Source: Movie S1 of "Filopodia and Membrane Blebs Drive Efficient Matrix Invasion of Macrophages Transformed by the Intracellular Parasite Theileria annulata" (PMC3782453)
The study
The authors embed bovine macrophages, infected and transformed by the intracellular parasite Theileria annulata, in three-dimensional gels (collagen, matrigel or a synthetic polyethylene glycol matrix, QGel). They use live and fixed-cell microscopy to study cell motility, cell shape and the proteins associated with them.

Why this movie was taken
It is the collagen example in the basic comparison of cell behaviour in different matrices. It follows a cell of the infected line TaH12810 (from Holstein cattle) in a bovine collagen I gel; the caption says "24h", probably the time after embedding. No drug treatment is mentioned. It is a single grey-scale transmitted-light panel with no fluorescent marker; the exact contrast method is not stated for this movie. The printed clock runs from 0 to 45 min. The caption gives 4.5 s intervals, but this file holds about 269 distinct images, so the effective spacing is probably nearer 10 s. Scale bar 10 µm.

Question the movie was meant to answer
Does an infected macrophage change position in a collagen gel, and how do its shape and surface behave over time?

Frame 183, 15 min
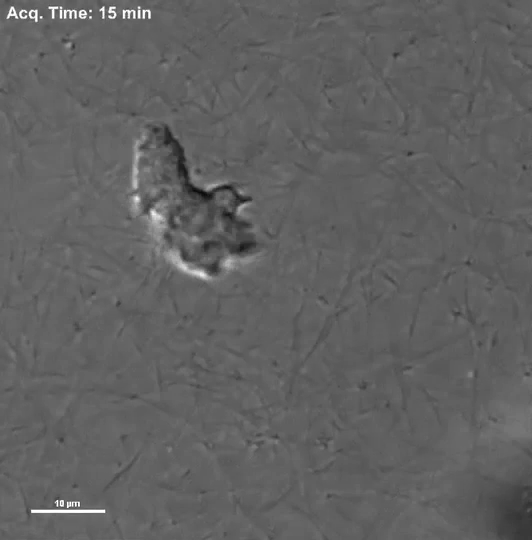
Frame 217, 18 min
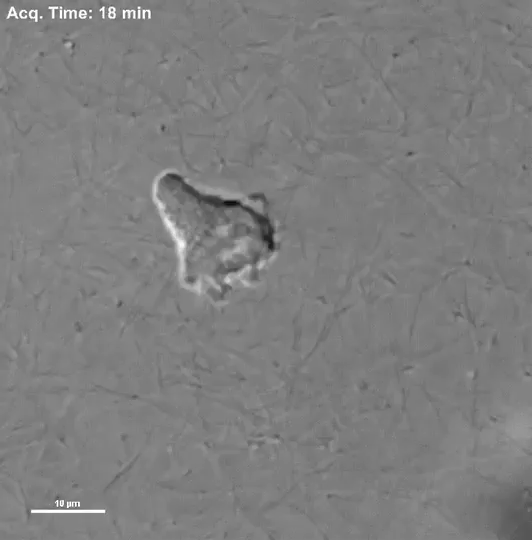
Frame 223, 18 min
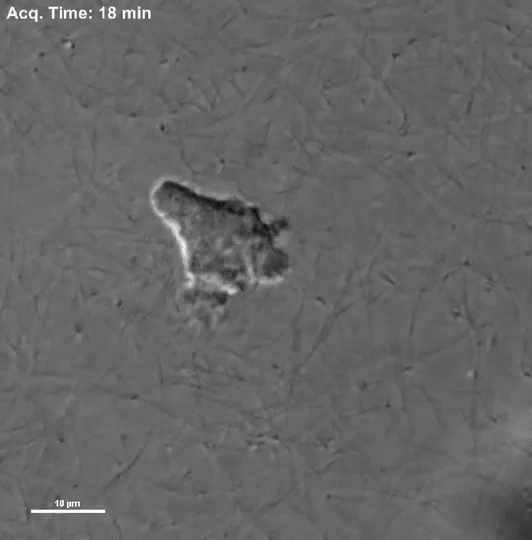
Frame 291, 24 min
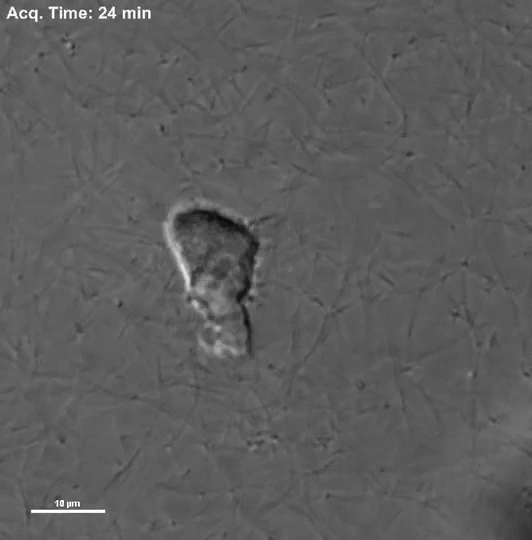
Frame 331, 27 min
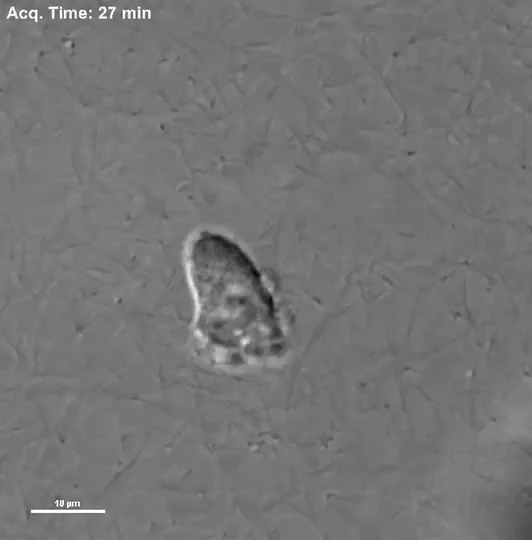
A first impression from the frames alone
The cell is slowest while it visibly strains the collagen, and fastest when visible strain is absent. From the contact sheets the body moves roughly 25 µm in 0–18 min, only about 15 µm in 18–33 min, and again roughly 25 µm in 33–45 min. The slow period is when fibrils around it are most clearly drawn inward and the front is broad and split; the fast period shows little fibril displacement. Inference: strong grip on several sides may hold this cell back, with fast movement needing lower adhesion or fewer competing grips, like a switch between adhesive and weakly adhesive amoeboid modes. The main alternative is that the cell leaves the focal layer after about 34 min, so traction is merely unseen there.

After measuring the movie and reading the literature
Gel pulling does not predict cell speed
In one film of one parasite-infected macrophage in collagen, the cell pulls fibres toward itself and moves in stops and bursts, but it pulled less during bursts than during neighbouring stalls in only 8 of 15 comparisons, so visible pulling does not predict its speed.

The decisive test, traction at all depths in many cells, cannot be run: this is one cell, one movie, one focal plane. Within those limits the proposed rule, slow while straining the gel and fast when not, fails.

Both halves of the description exist. The cell travelled 26, 16 and 25 µm in the three periods named. It also really pulls the gel: fibrils 2-6 µm away were drawn in by about 0.09 µm early, 0.20-0.24 µm from 18 to 33 min, and 0.04 µm at the end, against a floor of -0.018 ± 0.012 µm for mock cells in empty gel; block matching with before-only or after-only references gave the same mid-movie rise.

But inside those periods the cell moves in bursts and stalls, and strain does not follow them. Strain was lower in the burst than in the adjacent stall in 8 of 15 pairs, and in 4 of 8 while the cell was in focus, no better than a coin toss. The correlation is 0.01 over all windows and -0.19, within chance, in focus. The greatest strain goes with 2.1 µm/min, and the next two minutes reach 3.7 µm/min still under strain; the least strained minutes contain a near stop.

The late fall in strain follows focus. From frame 300 on, strain tracks the cell's edge sharpness at 0.94 as the cell turns bright and blurred while fibrils stay visible; Movie S6 shows the same dark-to-bright change. That traction persists out of plane is inference.

Focus does not explain everything. In the first 15 min the cell came into focus with no change in strain, and strain doubled at about 16-20 min with brightness steady. This rise came between a burst and a stall, the one transition that fits the reader's idea well. Its cause is untested. A strain-leads-speed trend (0.44-0.49 at 2-3 min, frames 183-400) disappeared over the full in-focus set.

The ordinary account of the rhythm is the saltatory movement the authors report and plot for matrigel, with pores along the path; similar speed oscillations in collagen are tied to nuclear deformation in fibrosarcoma cells. No nucleus or pore is visible here, so that cause too is untested. I found no gel displacement measurement in the paper, including its collagen panel Fig S2B. The relation could not be repeated: the matrigel movies opened have no resolvable fibrils. What remains is a strain measurement for a single infected cell, not evidence for an adhesion switch.

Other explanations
(a) Grip on several sides holds the cell back. For: the 18-24 min stall has broad lateral pull (side 0.26, front 0.15, rear 0.12 µm) and the burst before it had 0.114 µm against 0.228 µm in the stall, at similar focus (frames 184 and 256). Against: 4 of 8 in-focus pairs go the other way; 2-4 µm/min occurs with undiminished side and rear pull at 30-34 min. About 0.1.
(b) Stretch then recoil. For: rho 0.44-0.49 between strain and speed 2-3 min later in frames 183-400. Against: -0.17 to -0.14 over the full in-focus set; no sudden recoil in the half-minute series. About 0.05.
(c) Strain is a halo or texture artefact. Against: mock-cell floor, block matching, split references, injection. Under 0.05 for 18-33 min; before frame 75 the cell is at the image edge and values are less safe.
(d) The cell is truly untethered after 36 min. Not excluded from one plane; but it also stalls there, so this would not give speed. About 0.15.

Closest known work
Nearest: PMC3782453 (opened), same line and movie; stop-and-go speed reported, gel strain not measured.
PMC6627020 (opened, passages): fibrosarcoma cells in collagen show speed oscillations with nuclear deformation and recoil, named saltatory locomotion. Same: stop-and-go in collagen. Differs: nucleus measured there, not visible here.
PMC6414652 (opened, passages): mesenchymal cells stay stagnant while recruiting fibres, then jump on recoil. Differs: no recoil here, and fast movement also occurs under strain.
PMC9098560 (opened, passages): bladder cancer lines in collagen; the fastest line at low collagen also shows the largest fibre displacement. Across lines, not minute by minute.
PMC4583262 (opened, passages): Toxoplasma-infected dendritic cells migrate amoeboid-like and integrin-independently in collagen; no strain in the passages seen.
Abstract only: PMC6964905, PMC12994749.
Left as new: only a strain measurement for one Theileria-infected cell.

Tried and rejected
Coarse block speeds (match the reader, hide bursts and stalls). Lagged correlation (positive in 183-400, gone in full in-focus set). Partial correlation on focus (0.10-0.12). Focus as explanation of the whole strain curve: rejected for frames 1-180 and for the 16-20 min rise; kept only for the late drop. Drift: mostly under 1 px, up to 2.5 px in the first seconds, removed with far pixels. Clock gaps: none. Permanent set of the gel: split references keep the rise. Matrigel movies for strain: no resolvable fibrils.

